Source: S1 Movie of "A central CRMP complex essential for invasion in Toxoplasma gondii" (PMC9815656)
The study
The authors examine two Cysteine Repeat Modular Proteins, CRMPA and CRMPB, in the parasite T. gondii (RH strain tachyzoites grown in human foreskin fibroblasts). They ask where these proteins are, which proteins associate with them, and what they do when the parasite enters host cells.

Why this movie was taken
It is live imaging of parasites developing inside host cells, to follow CRMPA, CRMPB and four candidate partner proteins. Each panel shows one Halo-tagged protein; the Halo dye used in the study is Janelia Fluor 646. CRMPA carries Halo in its extracellular part; all the others carry it at the C-terminus. The display is greyscale and appears inverted (dark = more signal). Eight labelled panels: top row CRMPB, CRMPB, CRMPA, CRMPA; bottom row Mic15, TSP1, 247000 (TGGT1_247000), 285500 (TGGT1_285500). Each panel has its own clock in seconds, from 0 s to 17 or 18 s. No scale bar is shown, and magnification may differ between panels.

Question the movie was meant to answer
Where is each tagged protein within the intracellular parasites, and does its distribution change over seconds or stay the same?

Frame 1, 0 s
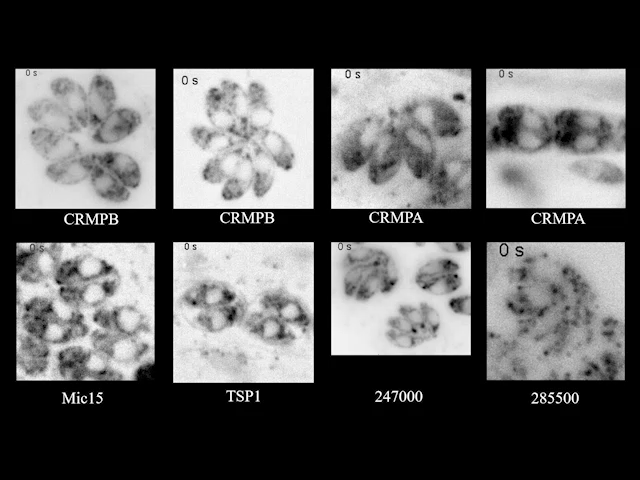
The parasites here are Toxoplasma tachyzoites growing inside fibroblasts, each group enclosed in a parasitophorous vacuole. Tachyzoites build two daughters within each mother, and the progeny often form rosettes, basal ends joined at a central residual body and apical ends outward. Membrane and secreted proteins pass through the ER, Golgi and endosome-like compartments. Some are stored in apical micronemes and rhoptries, which discharge during invasion. Other work links the CRMPs and partners to rhoptry discharge, so where the parasite keeps them before invasion matters.

These parasites are intracellular and still grouped in their vacuoles, with no sign of egress. CRMPB lies in patches and puncta through the cell bodies, sparing pale ovals that are probably nuclei; in one rosette puncta also gather at the centre, where basal ends meet. CRMPA is patchy too, densest to one side of the nuclei in paired parasites. Mic15 and TSP1 surround the nuclei in coarse patches, 247000 adds a few intense spots to a weaker background, and 285500 is mostly separate puncta. None is confined to an apical cap, as a purely micronemal protein would tend to be. ER and transport vesicles are plausible sites, but only later frames can show whether the puncta move.

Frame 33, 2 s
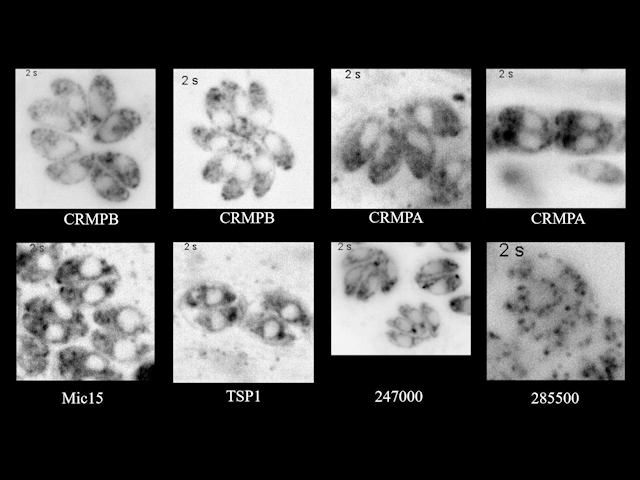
The parasites hold still while some of the tagged protein shifts inside them. Over 2 s, cell outlines, rosettes and the pale probable nuclei keep their places, so whole-cell movement cannot explain the local rearrangement. Many 285500 puncta jiggle and regroup from one image to the next, about 0.2 s apart, while a few others inside the same vacuole do not leave their spot, so even this protein is not all on moving carriers. In the lowest 247000 vacuole the strongest spot holds its place and strength as its neighbour weakens, and a strong spot at the edge of a neighbouring vacuole also stays put. CRMPB and CRMPA change more subtly: small dense points regroup within the same broad territories, including the rosette centre for CRMPB. Mic15 and TSP1 keep their patches around the nuclei, with only finer spots varying.

This fits a mobile vesicle pool alongside steadier compartments, such as ER or Golgi. In other work, Toxoplasma vesicles move on actin with myosin F (PMC7880465), so that is a plausible driver, untested here. Isolated puncta can be followed for a second or more, but crowded ones blur into each other and some may simply drift through focus. No protein has accumulated at the apical ends or been visibly released.

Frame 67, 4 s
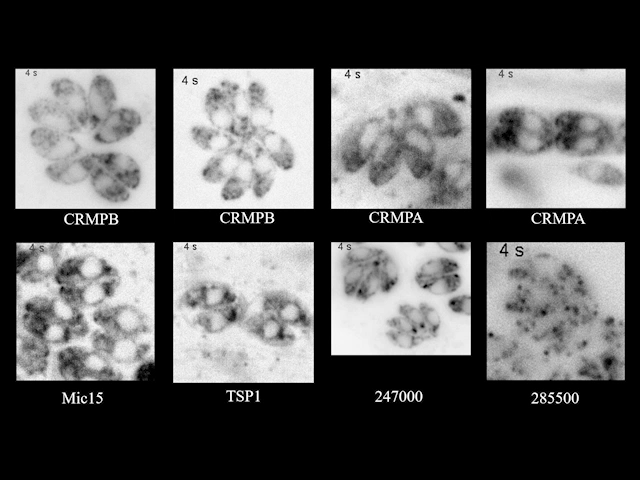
The parasites keep two protein pools apart: small carriers that keep shifting, and broad territories that hold. The puncta of 285500 rearrange again within motionless cells, although several among them stay fixed. In the lowest 247000 vacuole the strongest spot still holds its place beside a nucleus while its neighbour, which had weakened, strengthens again; in the largest vacuole a new spot builds up within one parasite. So 247000 combines anchored structures with material that comes and goes. The Mic15 and TSP1 patches stay beside the same nuclei while only fine points within them vary, as expected if much of each protein sits in anchored secretory compartments.

CRMPA also holds its place. In the fan-shaped group its densest signal fills the outward part of each parasite, beyond the nucleus. If that group follows the usual rosette layout, this is the apical side, where other work places the Golgi and endosome-like compartments (PMC7880465). CRMPB still labels both cell bodies and the rosette centre, so some probably lies in or near the residual body. No protein visibly builds up at the apical tips.

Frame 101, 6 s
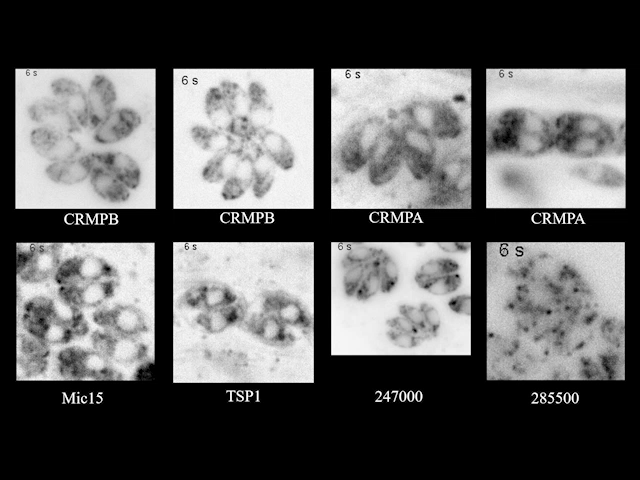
The parasites keep most of their carriers moving over short distances, but a few make straight runs. In the 285500 vacuole, puncta along the margin separate and regroup within the same small clusters, while a faint arc at the vacuole edge stays put. One dense punctum on the border of the pale area shifts slightly one way, turns at about 5 s and then moves steadily the other way along that border, and a short rod-like cluster nearby slides along its own axis. Steady movement along a line suggests a track rather than free diffusion; actin is the likely one, since in other work Toxoplasma vesicles make actin-dependent runs and often reverse (PMC7880465). If each cluster belongs to one parasite, most carriers are probably shuttling within a cell body, and there is no common direction toward one pole.

CRMPB also rearranges at the rosette centre, where a dense spot becomes more distinct while the surrounding cells hold still. This suggests that material at the shared basal region can move, although a shift through focus would look similar. In the lowest 247000 vacuole one spot fades while the strongest keeps its place. CRMPA's dense territory beside the paired nuclei persists with only fine granular variation, and the Mic15 and TSP1 patches hold, supporting steadier compartments for much of these proteins.

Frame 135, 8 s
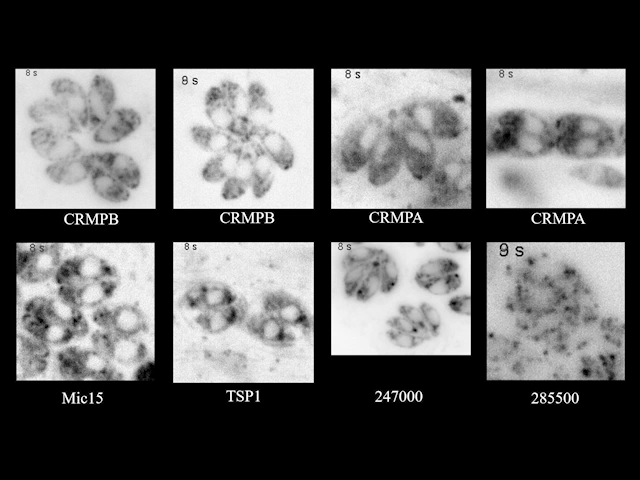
The parasites keep much of their Mic15 in a compartment that wraps the nucleus, while smaller structures inside that territory shift. In the vacuole with two parasites, Mic15 fills a large patch on one side of each nucleus and a smaller one on the other. In a neighbouring parasite it forms a thin rim around the nucleus. That layout suggests ER continuous with the nuclear envelope, perhaps with Golgi or endosome-like compartments in the larger patch, though no organelle marker confirms this. The nuclei and patches hold still while dense points within the patches regroup, probably as vesicles move, although focus and noise could explain the faintest changes.

The 285500 puncta again rearrange with no net flow toward one pole; the carrier running along the border of the pale area continues the same way but dims, as if leaving focus or losing cargo. At the rosette centre, the dense CRMPB spot stands out less than before, so its earlier sharpening was not lasting accumulation. CRMPA and TSP1 keep their broad territories, and no parasite shows visible apical build-up or release.

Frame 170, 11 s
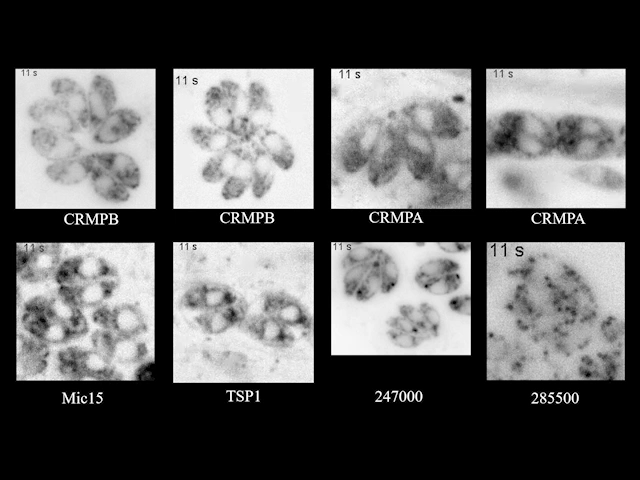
The parasites keep redistributing 285500 on small carriers, while Mic15 stays within its territories. Over 2 s on its own clock, the 285500 puncta in the large vacuole go from a loose scatter to short rows and arcs, several bordering paler areas. If those areas are cell bodies or nuclei, the carriers may be following paths around them. A faint punctum, probably the one that began its run at about 5 s, carries on in the same direction and by 11 s has covered roughly a sixth of the vacuole's width, which favours a guided path for at least some carriers. Most others still wander locally, with no net flow toward one pole.

Mic15 keeps its rims and patches around the same nuclei, which argues for a steady compartment as a whole. Inside it, dense points still appear, merge and fade over about a second, including in the two-parasite vacuole, so some internal traffic or remodelling probably continues, although noise adds to the finest changes. In the lowest 247000 vacuole the strongest spot holds its place and its neighbour stays dim, while spots in neighbouring vacuoles also remain, so much of the bright 247000 sits in anchored structures. CRMPA, CRMPB and TSP1 hold their territories.

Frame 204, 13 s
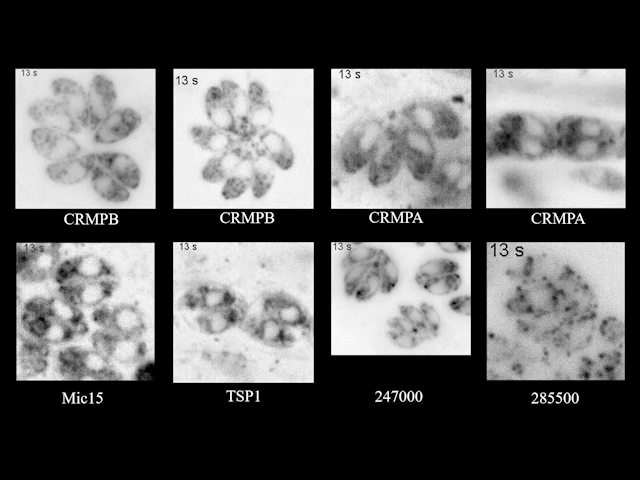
The parasites are moving 285500 carriers over short distances, gathering some into tighter groups while others spread out. At one edge of the large vacuole, a branched cluster draws together into a compact column as its side arm fades, and a row along the opposite margin breaks up into clumps. The clusters change differently from one another, while an isolated spot outside the vacuole stays put, so local vesicle movement explains this better than a whole-field focus shift. Short actin-guided runs or confined diffusion could both produce it. The rows I noted earlier were therefore at least partly transient, although puncta still border a pale area.

CRMPA behaves differently: its dense territory beside the paired nuclei persists, and a small dense spot near one nucleus holds over these 2 s, although that is too short to say whether it marks a lasting organelle. The CRMPB puncta at the rosette centre shift slightly but stay there. The strongest 247000 spot in the lowest vacuole still keeps its place, while Mic15 and TSP1 hold their perinuclear patches.

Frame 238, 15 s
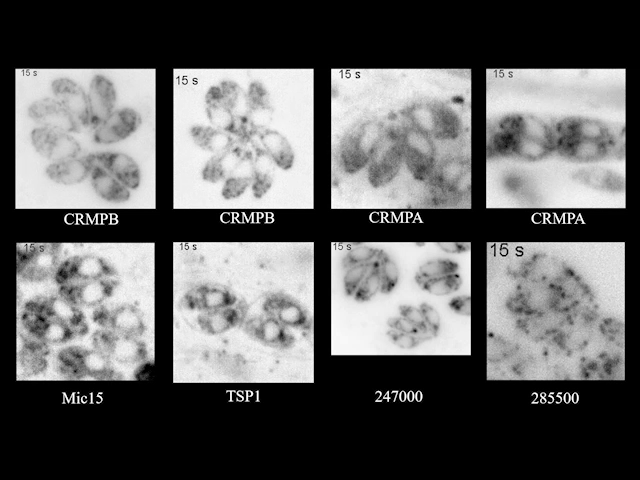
The parasites do not keep the 285500 clusters together: carriers that had gathered are dispersing again within about a second. At the edge of the large vacuole, the compact column loosens into an oblique string of separate puncta, and the dense group at another point on the margin spreads into a short row along it. The gathering at 13 s was therefore brief, not the assembly of a lasting organelle. Puncta still border the same pale area, and the isolated spot outside stays fixed, so the carriers probably make short back-and-forth movements within a confined space, by actin-guided runs or diffusion.

CRMPB puncta become more distinct at both rosette centres, but similar sharpening has faded before, so this is not evidence of delivery. In the 247000 parasites, a strong spot at the boundary between two cells persists while spots elsewhere vary. CRMPA, Mic15 and TSP1 hold their territories, and no protein shifts toward the apical tips.

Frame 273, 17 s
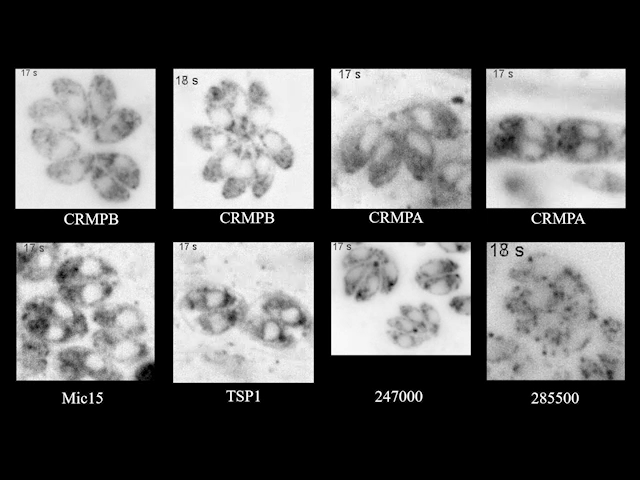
The parasites end the recording with the same division between mobile and steady pools. The 285500 carriers are still rearranging: in the large vacuole, the oblique string of puncta loosens further and a distinct spot appears at the vacuole's edge, while the row along the opposite margin stays recognisable with its puncta reshuffled. This fits short, confined vesicle movement, although the new spot could have come into focus rather than travelled there. A few 285500 puncta inside the vacuole have not left their places since the start, so part of this protein is anchored too.

The dense CRMPB spot at one rosette centre fades again while central label remains, so it probably fluctuates in focus or position within a lasting basal pool. The 247000 spot between two cells dims without leaving its place, whereas the strongest spot in the lowest vacuole has held both place and strength throughout, which is the better evidence for an anchored structure. CRMPA keeps its dense territory beside the paired nuclei, but several of its fine points fade, so the territory outlasts the points within it. Mic15 and TSP1 keep their perinuclear patches. Over about 18 s, no protein visibly accumulates apically or leaves the cells, so these parasites show local traffic without signs of secretion.

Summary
Tachyzoites stay grouped in their vacuoles inside host fibroblasts throughout, and their outlines and pale probable nuclei barely move from 0 to 18 s. Within them, the proteins fall roughly into mobile and steadier pools. The 285500 puncta rearrange most: they form rows and arcs at 11 s, tighter clusters at 13 s, and loosen again from 15 to 18 s. Most wander only a few percent of the vacuole's width, a few make straight runs or reverse along a line, several never move, and there is no net flow toward either pole. 247000 is steady overall: one strong spot in the lowest vacuole holds its place for the whole movie while its neighbour weakens, recovers and fades between 0 and 6 s. CRMPB puncta regroup within cell bodies and at rosette centres, while CRMPA keeps dense territories beside or beyond the nuclei. Mic15 and TSP1 keep coarse perinuclear patches, which suggests ER, Golgi or endosome-like compartments, though no organelle marker is shown; fine points inside the Mic15 patches still change over about a second. Small vesicles probably move by actin-guided runs, as Rab6 vesicles do in other work (PMC7880465), and by confined diffusion. No protein visibly builds up at the apical tips or leaves the parasites.

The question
The movie answers this partly. All six proteins lie mainly in patches or puncta within the cell bodies, and none is confined to an apical cap. This agrees with the scattered puncta reported for CRMPs (PMC9670195) and Mic15 (PMC9218915) in fixed parasites. Over a second or so, 285500 changes most clearly, TSP1 and 247000 least, and CRMPA, CRMPB and Mic15 change finely within lasting territories. A steady patch can still hide exchange of molecules. Images about 0.2 s apart let isolated puncta be followed, but crowding, noise, fading and movement out of focus limit the tracks, and with no scale bar speeds cannot be given. Without organelle markers or two labels in one cell, the compartments, and whether the proteins travel together, remain unknown.

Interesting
1. CRMPB persists where parasites meet at rosette centres. It may lie in the residual body and pass between connected parasites, which in other work exchange material through an actin-dependent network (PMC5375643). The location is fairly clear, its meaning uncertain. Bleaching the centre or one cell, with a residual-body marker such as Myosin I, would test exchange.

2. 285500 is far more punctate and mobile than Mic15 or TSP1, so candidate partners may be kept largely apart until invasion. I am moderately confident of the contrast, but expression level, magnification and focal plane could contribute. Fast two-colour imaging in the same parasites, with and without actin disruption, would test this.

3. In the CRMPA panel two pale ovals share what looks like one outline with no visible gap, whereas a pale seam separates the Mic15 pair and gaps separate the TSP1 parasites. The CRMPA ovals could be two tightly pressed parasites or one parasite late in division, and the latter would mean the dense patches might be secretory organelles being shared between daughters. Confidence is low. An IMC1 marker with a DNA stain would distinguish them, and a Golgi marker would identify the patches.

